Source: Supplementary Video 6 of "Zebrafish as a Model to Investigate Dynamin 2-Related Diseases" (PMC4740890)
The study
Mutations in human dynamin-2 (DNM2), a GTPase that mediates membrane fission, cause either centronuclear myopathy (CNM) or a dominant intermediate Charcot-Marie-Tooth neuropathy (CMT). The authors knock down dnm2a in zebrafish and, separately, inject one-cell embryos with human DNM2 mRNA that is wild-type or carries a CNM (R522H) or CMT (G537C) mutation, then examine movement, muscle and motor neurons.

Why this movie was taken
It is one of three matching touch-evoked response tests (wild-type, CNM and CMT mRNA). This one shows an embryo injected with the CMT mRNA (G537C, in the PH domain; 200 pg per embryo was the chosen dose) at 48 h post fertilization. In the test, a needle is used to touch the tail gently and the reaction is watched. There is one panel, an ordinary light view with no fluorescent marker described; colours report no molecule. Frame interval, playback speed and scale are not given, and no clock or scale bar is visible in the two frames seen.

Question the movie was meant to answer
How does an embryo expressing this mutant human DNM2 respond to touch?

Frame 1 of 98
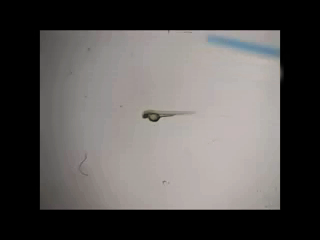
The system is the touch-escape circuit of a 48-hour zebrafish embryo, which at rest gives no sign yet of how well it works. In zebrafish of this age, Rohon-Beard sensory neurons in the trunk and tail detect a touch and excite hindbrain and spinal interneurons. Those drive motor neurons on alternating sides, whose acetylcholine makes the segmental muscle contract, so a normal embryo bends sharply and then swims off with tail beats.

Dynamin-2 could matter at several of these steps: it pinches vesicles off membranes, supporting endocytosis and membrane turnover in neurons, and in muscle it helps maintain the membrane system that links excitation to contraction. The G537C change lies in the PH domain, which binds membrane phosphoinositides. Because the embryo still has its own dynamin, any defect would probably reflect interference by the mutant protein. Touch tests the whole chain, so a weak response alone could not separate nerve from muscle failure.

Here the embryo lies on its side, with its head, round yolk and tapering yolk extension visible and its trunk and tail straight, so no gross curvature would hinder swimming. The probable needle is still well away from the tail. Stillness before touch is normal and does not indicate paralysis.

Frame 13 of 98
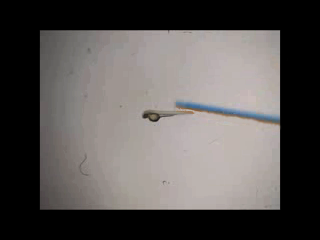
The escape circuit has not been triggered yet: the embryo keeps the same position and straight posture while the needle comes down in steps to lie along the dorsal side of its tail. A narrow gap still seems to separate needle and skin, so the Rohon-Beard endings, which fire when the skin is deformed, have probably had no adequate stimulus. The darker, sharper tail tip beside the needle is more likely optical than a muscle contraction, since the rest of the axis does not bend.

Ignoring an approaching object is expected at 48 h. In other zebrafish work, visual responses appear at around three days and looming escapes later still, and the lateral line that senses water movement is only beginning to mature. This stillness therefore says nothing about the G537C protein's effect on nerve or muscle. It does give a quiet baseline, with no spontaneous swimming seen, against which a bend after contact can be judged.

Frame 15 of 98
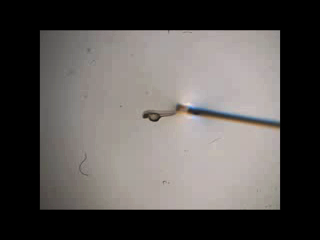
The embryo still shows no escape movement, although the needle now overlaps the tail and this may be the moment the stimulus begins. The head and yolk stay in place and the visible trunk remains straight, so neither a strong bend nor a forward thrust has started. The bright flare around the needle tip probably marks it breaking the water surface. The needle I described as lying along the tail was therefore probably still above the water, and the apparent gap did not measure its distance from the skin.

The needle and the flare hide the distal tail, so contact and any small local twitch cannot be seen. If the skin has been pressed, Rohon-Beard endings there could already be firing. In other zebrafish work, touch leads to a bend within tens of milliseconds or less, but without a known frame interval, this stillness cannot be read as delay or weakness caused by G537C.

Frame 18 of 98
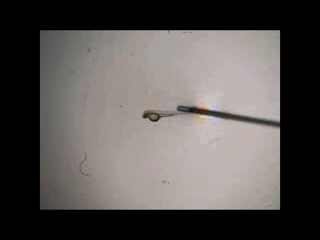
The embryo still makes no escape response: its head and yolk stay in place and its trunk remains straight as the needle pushes deeper into the water. The tip is now sharp and the surface flare has slid back along the shaft, so the needle is submerged and closer to the tail's depth. This makes my earlier suggestion that the stimulus might have begun at frame 15 less likely, since the tip was then probably only at the water surface.

The tail can now be followed further, running straight beside and partly beneath the tip. No bend or indentation shows there, so Rohon-Beard endings may be untouched, or pressed too lightly to recruit the escape circuit. The water disturbed by the needle's entry did not visibly move the embryo or make it swim. Because contact is still unproven, this quiet cannot be counted as a failed response or blamed on G537C.

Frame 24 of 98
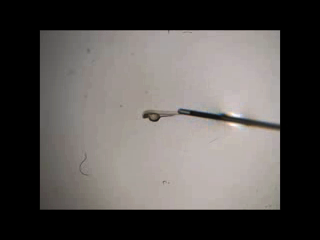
The embryo still makes no visible escape response, although the stimulus is now closer to reaching its skin. The needle sinks further in steps, and its tip comes to lie across the distal tail, as sharply focused as the embryo, so the two are probably at nearly the same depth. Contact is more plausible than at frame 18, but the needle hides the tail tip, where skin indentation or a small local twitch would show.

The head and yolk keep their place and the visible trunk stays straight, which argues against a completed swim bout. A brief bend that returned to rest could still be missed, because several successive frames look nearly identical and the real sampling may be coarse. If the needle is only resting lightly on the tail, too few Rohon-Beard neurons may be firing to recruit the escape circuit. The stillness therefore still cannot be assigned to G537C, or to nerve rather than muscle.

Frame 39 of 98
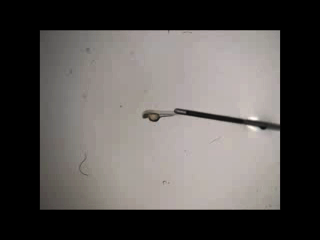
The embryo still makes no escape response, even as the needle advances headward over more of its tail and sinks deeper, with the waterline moving further back along the shaft. Its head and yolk hold their position and the visible trunk stays straight, so there is neither a strong bend nor a swim, and the needle is not pushing the body along.

The tip hides the tail beneath it, so the needle may be resting on the skin or passing just above it. The slow, stepwise approach also matters: in work on other tadpoles and fish, Rohon-Beard touch neurons respond best to rapid skin deformation and adapt quickly, so a gradual press could fail to recruit the escape circuit even in a healthy embryo. If firm contact has already occurred, reduced responsiveness becomes a possibility, but the movie does not yet show this, nor whether G537C would act in nerve or muscle.

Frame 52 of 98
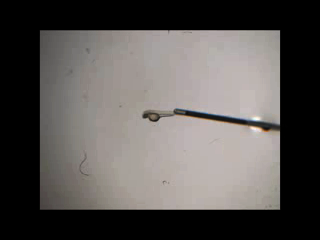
The embryo still makes no escape response: its head and yolk hold their place and the visible trunk stays straight while the needle lingers over the distal tail with only very small shifts. If the tip reached the skin by frame 39, no late bend or swim is seen to follow. The colour fringes on the needle that change between frames are an imaging effect, not contact.

This pause adds little new stimulus. A needle held nearly still, whether just above the skin or resting on it, would deform the Rohon-Beard endings little, and any that had fired would probably have adapted, leaving the hindbrain and spinal circuit without fresh drive. The continued quiet therefore fits an untouched embryo, an ineffective touch or a reduced response, and does not yet favour an effect of G537C. A clear, brisk displacement of the tail would be a much stronger test.

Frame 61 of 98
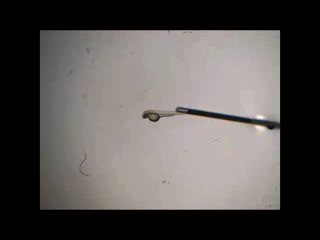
The embryo still makes no escape response: its head and yolk hold their place and the visible trunk stays straight while the needle eases slightly tailward and toward its dorsal side. The small retreat uncovers a little more of the tail, which lies straight, with no sustained bend that the needle had been hiding there.

The tail is not visibly dragged along as the needle slides over it. This weakens the idea that the needle was pressing firmly on the skin, although a light, slippery contact remains possible. Rohon-Beard endings would then have received little or no shear, probably too little to recruit the hindbrain and spinal escape circuit. The quiet therefore still fits a weak or absent stimulus at least as well as a G537C effect. The retreat may be the experimenter repositioning for a proper touch.

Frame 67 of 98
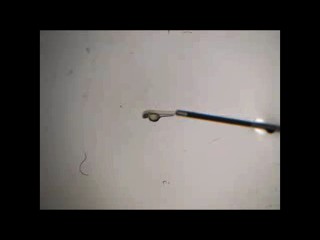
The embryo still makes no escape response as the needle sweeps back from the dorsal side toward the ventral side, across the line of its tail. The head and yolk stay in place, and the exposed trunk and proximal tail remain straight, with neither a bend nor a swim. The sweep comes in small steps, about 6% of a body length in all, so it is still a gentle stimulus rather than a brisk tap.

The tail next to the tip is not visibly pushed ventrally or levered against the body. A needle pressing sideways on so light and flexible a tail would be expected to deflect it, so the tip is probably passing over the skin or brushing it lightly, although it hides the distal tail. Rohon-Beard endings there may have received too little deformation to recruit the escape circuit. Even if the skin was brushed, this quiet is not a sign of G537C: the embryo given wild-type DNM2 in the matching movie also lies still for a long time with a needle over its tail.

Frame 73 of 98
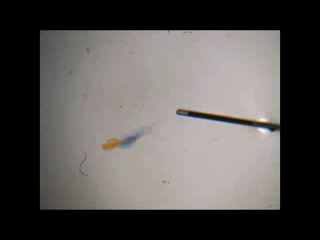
The escape circuit fires. At frame 70 the needle reaches its most ventral position over the tail, and the embryo begins to leave its place: the head and trunk partly fade there and a ghost of the displaced body appears behind the yolk. The embryo given wild-type DNM2 shows the same pattern just before it darts away. By frame 73 the G537C embryo has swum headfirst nearly one body length, turning roughly 30 degrees toward its former ventral side. The needle moves only slightly, and dorsally, so it did not push the embryo; its own muscle drove the swim. The last small ventral shift of the needle probably deformed the tail skin enough to excite Rohon-Beard neurons and recruit hindbrain and spinal neurons, though contact is hidden.

Sensing, motor output and contraction therefore still work, so G537C expression has not abolished them, and weak stimulation is the likelier reason for the earlier quiet. The smeared frame seems to blend two successive positions, with the yolk bulge already on the opposite side of the axis in the later one, so the body is probably rolling as it swims. The first bend and tail beats are lost in the blur, and left-right bends of an embryo on its side are largely toward or away from the camera.

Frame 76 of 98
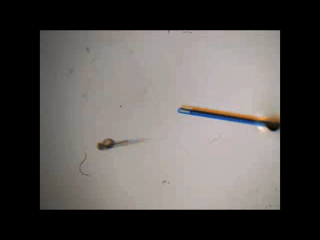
The swim is ending. The embryo's head and yolk, smeared at frame 73, are now sharp and only about a tenth of a body length further on, so it has lost most of its speed after a net advance of about one body length. In other work on fish this small, water drag stops the body almost as soon as the tail beats cease, so its spinal motor neurons have probably stopped driving the alternating contractions. The yolk now lies clearly on the opposite side of the body axis while the head still points the same way, so the embryo has rolled onto its other flank during the swim. The trunk looks nearly straight, with no obvious sustained contraction. The faint, colour-split tail is mostly an imaging effect and does not show a last beat.

One probable touch thus produced a bout that carried the embryo clear of the needle, supporting a working circuit from skin to muscle under G537C. The early stop is the notable feature. In other work, a light tail touch at two days evokes burst swimming for a few seconds [PMC13642170], and the wild-type DNM2 embryo in the matching movie keeps going until it leaves the field. The short bout therefore suggests reduced swimming, though one embryo and one unmeasured touch cannot show whether nerve or muscle is responsible.

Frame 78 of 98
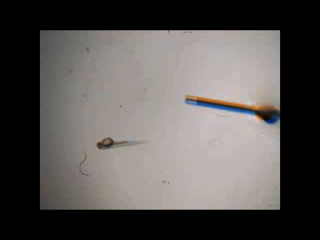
The escape bout has essentially ended: the embryo's head and yolk shift by only about 1% of a body length, and its axis swings back by a few degrees, nearly parallel to the line it lay along before the swim. With so little forward progress, the swimming circuit is probably no longer driving strong alternating contractions. The small realignment fits a passive settling of the tail or a last weak beat, and a slight roll could also contribute. The trunk and yolk extension can now be told apart, with no sustained bend to suggest muscle held in contraction.

The needle withdraws, well clear of the embryo, so this change is not a response to a second touch. The embryo does not follow its first bout with more swimming, although nothing blocks its path. That fits rhythmic motor drive that was brief or poorly sustained, but a weak stimulus could also end a bout early, so this interval cannot tie the stop to G537C.

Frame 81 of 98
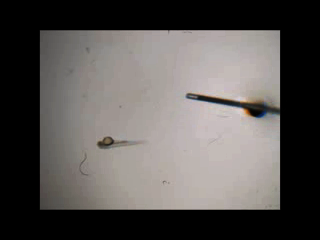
The embryo is back at rest and its swimming circuit shows no renewed activity. It does not advance again; the head and yolk shift by only a small fraction of body length, slightly tailward and toward the ventral side, while the tail tip stays almost in place. A propulsive beat should drive the body headward, so this is more likely passive settling, a slight roll, or water moved by the withdrawing needle.

The yolk now stands out more clearly on the ventral side, and the embryo again rests side-on. That is normal at 48 h: in other zebrafish work, the swim bladder inflates only days later and balance control is still immature, so side-lying after a bout is not by itself evidence of muscle weakness. The straight axis shows no obvious sustained contraction, although bends toward the camera would be hard to see. Without another touch, this quiet says nothing new about G537C.

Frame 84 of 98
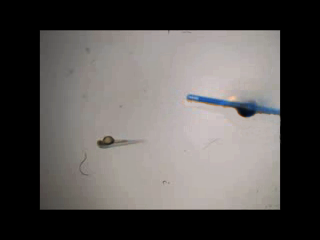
The embryo makes no new swim, but its body is still settling. The head and yolk go on drifting slowly toward the ventral side, by about 1% of a body length, nearly as far as between frames 78 and 81, while the axis stays straight. There is no headward advance, so this fits passive settling, a slight roll or slow water movement better than continued weak tail beats, which should have carried the embryo forward.

The needle is still far from the skin and seems to be lifting out, as the waterline moves toward its tip. This small disturbance provokes no swim, and the Rohon-Beard endings have no contact to report. There is also no repeat bout after the escape, so the single touch response seems to have switched off cleanly in this embryo. Quiet without a stimulus is normal at 48 h, so it reveals neither fatigue nor a G537C defect; only a second touch could test whether the circuit can respond again.

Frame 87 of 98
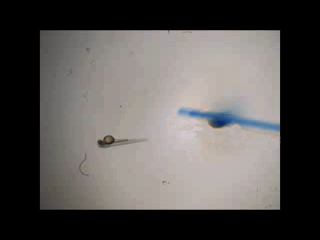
The embryo stays at rest, and its escape circuit is not re-engaged. The slow ventralward drift makes one last step of about 1% of a body length, with no bend or forward thrust, even as the needle abruptly swings somewhat closer in the last frame. The needle still clears the tail tip by more than half a body length, and its waterline has moved further toward its tip. It is therefore partly lifted out of the water as it is moved, and whether it is leaving or being repositioned cannot be told here. The Rohon-Beard endings have nothing to report.

The tail suddenly looks sharper and complete to its tip in a video refresh of the whole picture, so this is not muscle activity. It shows a straight resting axis with no visible sustained contraction. The yolk still lies on the side it rolled to during the escape, so the embryo has not righted itself. Nothing new is learned about G537C.

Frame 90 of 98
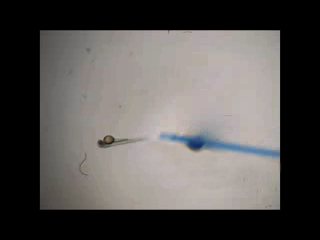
The embryo stays at rest, its escape circuit not yet re-engaged, although a second stimulus now seems to be on its way. The needle barely moves for most of the interval, then jumps ventrally to dorsally across the embryo's level and headward, ending nearly in line with the body axis, with its tip about a quarter of a body length behind the tail. It is probably being repositioned for another touch.

The head, yolk and tail do not move, and the slow ventralward drift has now stopped. The jump is seen only in the last frame, so any response to the approach, or to water it stirred, would not have had time to show. The blurred tip is probably still above the embryo's depth, and a visible gap separates it from the tail, so Rohon-Beard endings should have no direct contact to report. The quiet is expected and says nothing against G537C function; contact would test whether the circuit can fire again after its first bout.

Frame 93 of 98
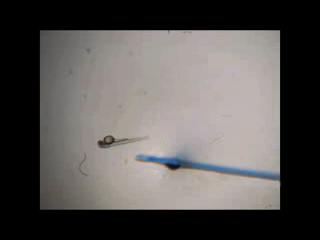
The embryo remains at rest and its escape circuit stays unrecruited, although the possible second stimulus has changed its line of approach. The needle holds almost still, then in the last frame jumps headward and to the dorsal side, so its tip now lies beside the tail rather than behind it. About a quarter of a body length of open water still separates tip from skin, so the Rohon-Beard endings should have had no direct contact to report.

The head, yolk and trunk keep their places while the needle waits in line with the tail, so its approach by frame 90 evoked no visible swim; the new jump is too recent to judge. That fits the earlier non-contact approaches and is expected at 48 h. The tail looks clearer to its tip without changing posture, probably another video refresh rather than a contraction. The needle is also sharper and may be nearer the embryo's depth, but until it touches, this quiet cannot show whether the circuit under G537C can fire again.

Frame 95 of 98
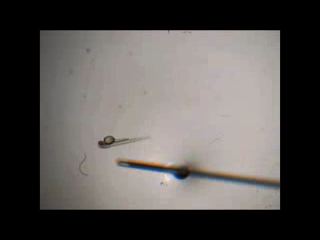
The embryo stays at rest and its escape circuit is still not recruited as the needle plunges deeper and jumps headward by more than a third of a body length in the last frame. The tip now lies dorsal to the anterior trunk, near the rear of the yolk rather than the tail, and about a fifth of a body length of open water still separates it from the body. Rohon-Beard endings in the trunk skin should therefore have no direct contact to report.

The head and yolk keep their places and the tail does not bend through frame 94, so the needle's previous approach evoked no visible swim. The fast entry itself appears only in the last frame, too late for any reaction to it to be seen. If the needle touched this far forward, trunk Rohon-Beard neurons, or trigeminal neurons if it reached the head, would carry the signal. In younger zebrafish embryos, stimulating more anterior Rohon-Beard neurons gives a larger bend [PMC4904276], so a second response might not be directly comparable with the first.

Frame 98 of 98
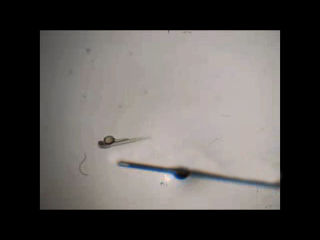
The embryo stays at rest and its escape circuit remains unrecruited to the end of the movie. The head, yolk and tail keep their places, and the needle holds beside the anterior trunk without closing the gap, so Rohon-Beard endings should still have no contact to report. The needle's altered edge in the last frame is a video effect, not a new approach. Frames 95 to 97 are nearly identical, so they add little time in which a delayed reaction to the needle's entry could have appeared.

The second touch is never seen, so recovery and fatigue go untested. What the movie shows is one self-propelled escape, so touch sensing, motor drive and contraction still work in this embryo given G537C mRNA. That escape covered only about one body length, much less than in the wild-type DNM2 movie, where the embryo leaves the field. Whether the difference is one of threshold, speed or endurance would need timed comparison of many embryos under the same touch.

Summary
In zebrafish, touch excites Rohon-Beard endings in tail skin. They recruit hindbrain and spinal circuits, motor neurons then drive alternating muscle contractions, and the embryo swims away. No clock is visible, so times are frame numbers. From frames 1 to 69 the embryo lies still and straight while the needle approaches, then overlaps its tail. Contact is never visible, and the tail is not seen to be displaced, so the stimulus was probably absent or too gentle. At frame 70 the needle reaches its most ventral position over the tail and the escape begins. By frame 73 the embryo has swum nearly one body length headfirst, turning toward its former ventral side. The needle hardly moves, so its own muscle drove the swim. By frame 76 it has nearly stopped, about one body length from its start and rolled onto its other flank. It then only drifts, by a few per cent of a body length, until about frame 87, probably because rhythmic motor drive ceased and water drag halted it. It stays at rest to frame 98, with no sustained bend. The needle returns at frames 87-98, but no second touch is seen.

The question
This embryo, given G537C mRNA, answers a probable tail touch with one short, self-propelled escape of about one body length, then stops. Touch sensing, motor drive and contraction are therefore not abolished. The response is nevertheless short: in the matching movie the embryo given wild-type DNM2 starts in the same way but travels at least 2.7 body lengths and leaves the field, and the CNM embryo also swims out, along a long curved path. The authors' supplement calls the CMT response defective, and this contrast fits that description. The earlier quiet is not a defect, because the wild-type embryo also lies still with a needle over its tail. Contact is hidden, latency and speed cannot be measured, and each movie shows one embryo, so the movie shows a curtailed swim but not its cause.

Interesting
First, the embryo rolled onto its other flank: its yolk lies on opposite sides of the body axis before and after the escape, although its head points the same way. I am confident of the roll. It may be ordinary immature balance or uneven left-right drive; high-speed filming from two angles in all mRNA groups would tell.

Second, the start of the escape looks preserved while its continuation is missing. In other work, a light touch at two days evokes burst swimming for a few seconds [PMC13642170]. The difference from wild type is clear in distance, but its meaning is not: it could reflect a weak stimulus, normal variation, or motor output or muscle that fails to sustain swimming. Calibrated touches, bout tracking and motor-nerve recordings, alongside direct muscle stimulation, could separate these.

Third, the CMT and CNM embryos behave differently here, one stopping early and one swimming on. In other zebrafish work, primary motor neurons drive the strong first bend of an escape, while secondary motor neurons regulate slower rhythmic swimming [PMC10656102]. My guess, with low confidence, is that G537C weakens sustained swimming through secondary motor neurons or their muscle. Imaging both motor neuron classes and testing slow swimming in the same embryos would check it.

